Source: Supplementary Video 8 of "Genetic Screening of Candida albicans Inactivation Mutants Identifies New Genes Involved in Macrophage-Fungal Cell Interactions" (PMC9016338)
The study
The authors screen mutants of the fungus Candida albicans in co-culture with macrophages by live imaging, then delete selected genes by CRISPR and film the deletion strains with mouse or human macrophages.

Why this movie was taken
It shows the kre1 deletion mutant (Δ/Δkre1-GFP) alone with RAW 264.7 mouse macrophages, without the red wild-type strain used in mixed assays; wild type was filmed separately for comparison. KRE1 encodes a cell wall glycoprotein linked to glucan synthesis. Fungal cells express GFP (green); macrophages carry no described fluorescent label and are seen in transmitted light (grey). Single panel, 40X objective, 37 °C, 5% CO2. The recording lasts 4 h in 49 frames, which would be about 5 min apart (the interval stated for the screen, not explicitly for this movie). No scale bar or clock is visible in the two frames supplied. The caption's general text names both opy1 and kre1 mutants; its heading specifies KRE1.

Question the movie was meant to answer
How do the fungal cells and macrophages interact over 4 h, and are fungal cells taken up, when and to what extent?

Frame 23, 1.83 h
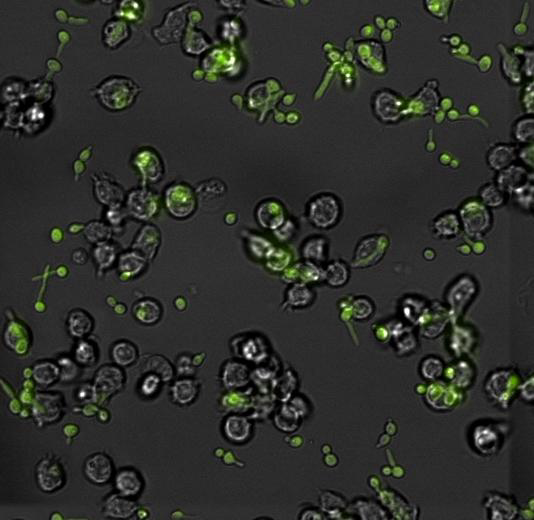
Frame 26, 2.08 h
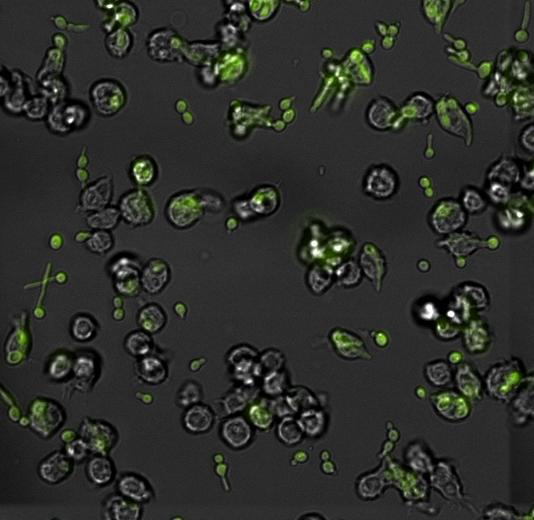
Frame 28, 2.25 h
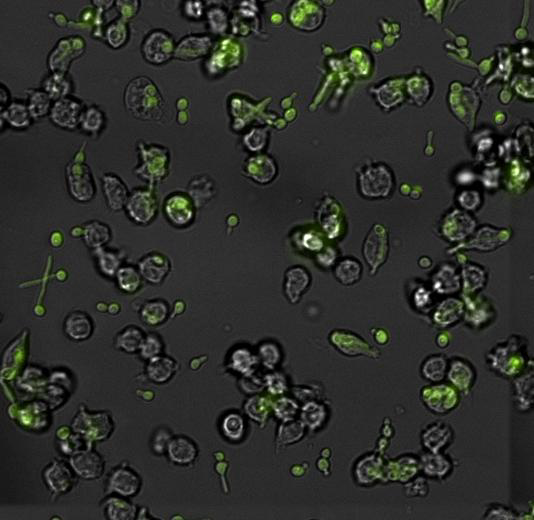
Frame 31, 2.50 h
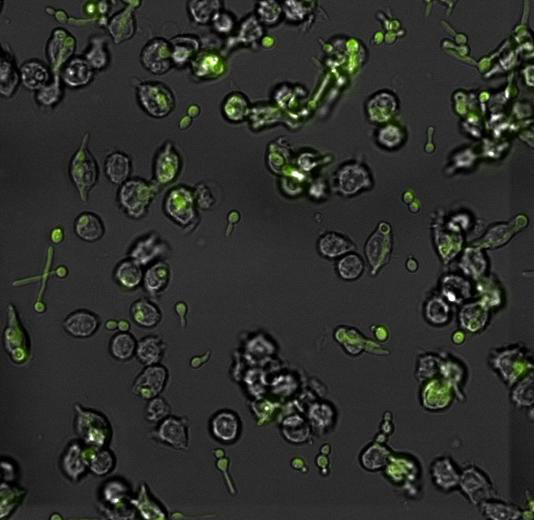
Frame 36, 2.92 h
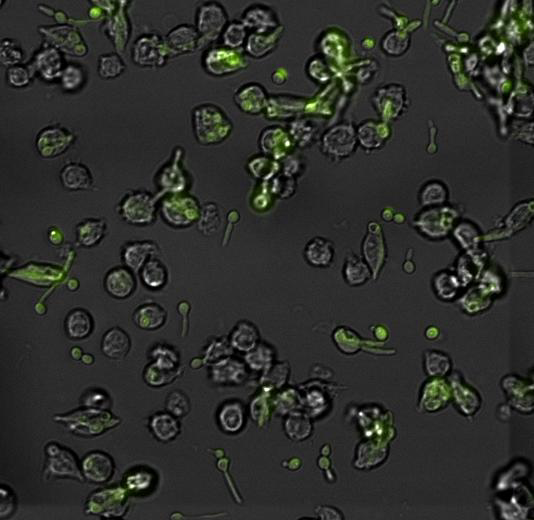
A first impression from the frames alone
The hypha-bearing spindle macrophage stays almost pinned in place and orientation for about 2 h. Seen: from frame 23 to 49 the spindle keeps nearly the same position and nearly the same long-axis direction, while neighbouring macrophages come, touch and leave. Its tail narrows and lengthens. The notes treat its shape and lack of rupture, but not its loss of travel. Inference: the captive hypha may act as a rigid strut or anchor that stops crawling, or the macrophage may have died without visibly bursting and be draped over the filament. Intact shape alone would then be a poor sign of survival.

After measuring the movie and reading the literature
Fungus-stretched macrophage stays put but is not pinned
A mouse macrophage stretched by a growing fungal filament ends two hours close to where it began, but it is not pinned: it repeatedly slides back and forth with its filament, roams about as little as ordinary neighbours, and two similar stretched cells in the same movie clearly travel or turn.

The first reader saw a spindle-shaped macrophage, with a yeast at one pole and a hypha along its side, apparently held in one place and direction for two hours. The proposed causes were a hypha acting as strut or anchor, or an unnoticed death. Survival cannot be tested: there is no viability marker. No hypha-free elongated macrophage was measured either.

After drift correction I marked the yeast pole and tail in every frame from 23 to 49. The cell ends 4.6 px from its start, about a sixth of a cell diameter. It is not still: its path is 198 px, against 20 px for the cleanest reference yeast. Pole and tail move together (r 0.90), with steps about three times larger along the axis than across. Orientation swings by 64 degrees in frames 23-26 and holds at 13 +/- 5 degrees only from frame 28. Length nearly doubles.

The reader's refuting test is largely met. GFP-free cells C, E and I wander 6.9-8.3 px about their mean, against 6.5 px for the spindle. In the reader's favour, all four GFP-free cells wander somewhat more, and their 80-min squared displacement is 139-189 against 66 px²; the difference is a fraction of a cell.

Of three hypha-bearing spindles inspected in this movie, none is pinned. One travels about 41 px and returns 36 px; one turns through large angles. In wild-type movies, two spindles in Video 7 and one short-hypha cell in Video 9 also turn. A hypha therefore need not stop travel or turning, and nothing here is specific to kre1. An anchor to the dish is unlikely because the yeast moves with the cell.

Passive rocking is the strongest rival. All five stage jumps fall on spindle y-steps of 6 px or more, though the excess is not significant (p 0.09 and 0.18), and the axial bias survives removing them (3.0). A pale ghost-like body is also carried about by a neighbour, so movement does not prove life. Death is less likely than not, but open.

The paper reports fungi "dramatically stretching the macrophage membrane"; the figures viewed plot uptake, not travel. The nearest paper opened links hyphal folding to macrophage motility. What remains is an axial step bias, measured in one cell, which simple elongation might explain. Interest is low.

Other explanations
1. Passive rocking by flow, stage or neighbours: about 20%. For: autocorrelation near -0.5; all five stage-jump frames have y-steps of 6 px or more (p 0.09); the ghost body is carried by its neighbour; tail contact in frames 38-43. Against: signed correlation with stage -0.13; large steps without a jump (27 to 28, 45 to 46); anisotropy 3.0 without jump frames; step correlations with tracked full-window macrophages are low in y (-0.23 to 0.29), though x reaches 0.44 (M) and 0.30 (B).
2. Dead macrophage draped over the filament: about 15%. Against: changing outline and width. Not excluded: no marker, and a dead loose cell could be moved. It overlaps rival 1.
3. Hypha anchored to the dish: about 5%. Against: yeast and tail move with the cell.
4. Internal strut that limits turning or slows travel: about 15% as a contributor, not exclusive. For: angle settles once length passes about 45 px (n=1); GFP-free cells wander more (4 of 4). Against: spindle O in this movie and two spindles in Video 7 turn; spindle P travels.
5. Registration or landmark error: about 5%. Hand and tracker steps agree at r 0.87 (y) and 0.72 (x) but share the same alignment; r1 scatter is small. A poorly tracked reference, r8, correlates 0.51 with the pole.

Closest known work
Nearest opened: PMC8053999 (passages). Macrophages fold C. albicans hyphae, and folding relates to macrophage motility. Same: macrophage force on a captive hypha. Differs: here the hypha stays mostly straight and the cell elongates; the passages read do not describe step direction relative to the hypha.
PMC3305454 (passages): macrophage speeds tracked with C. albicans, mean 1.8 µm/min with wild type; not separated by captive hypha in the passages read.
PMC5715939 (passages): migration slowed within biofilms, an external obstacle.
Not opened, search result only: PMC3430864 (partial engulfment of hyphae without lysis); PMC12998087 and PMC3724483 (long fibres and frustrated phagocytosis).
Left as new: only the axial step pattern, measured in one cell.

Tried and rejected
Automatic segmentation merged touching cells. Template tracks D, F, G, H, K and N jumped cells in part; only windows judged valid by eye were used and N, G, H, K were dropped. References r2, r7, r8 and r10 were lost, budding or scattered. Tracks in Videos 7 and 9 mostly failed on image check and their numbers are not used; turning there is by eye. My first version called motion evidence of life; the ghost-body comparison weakened that. It also called stage jumps unrelated; all five coincide with y-steps of 6 px or more, though not significantly. No micrometre speeds are given because no reliable scale was available.

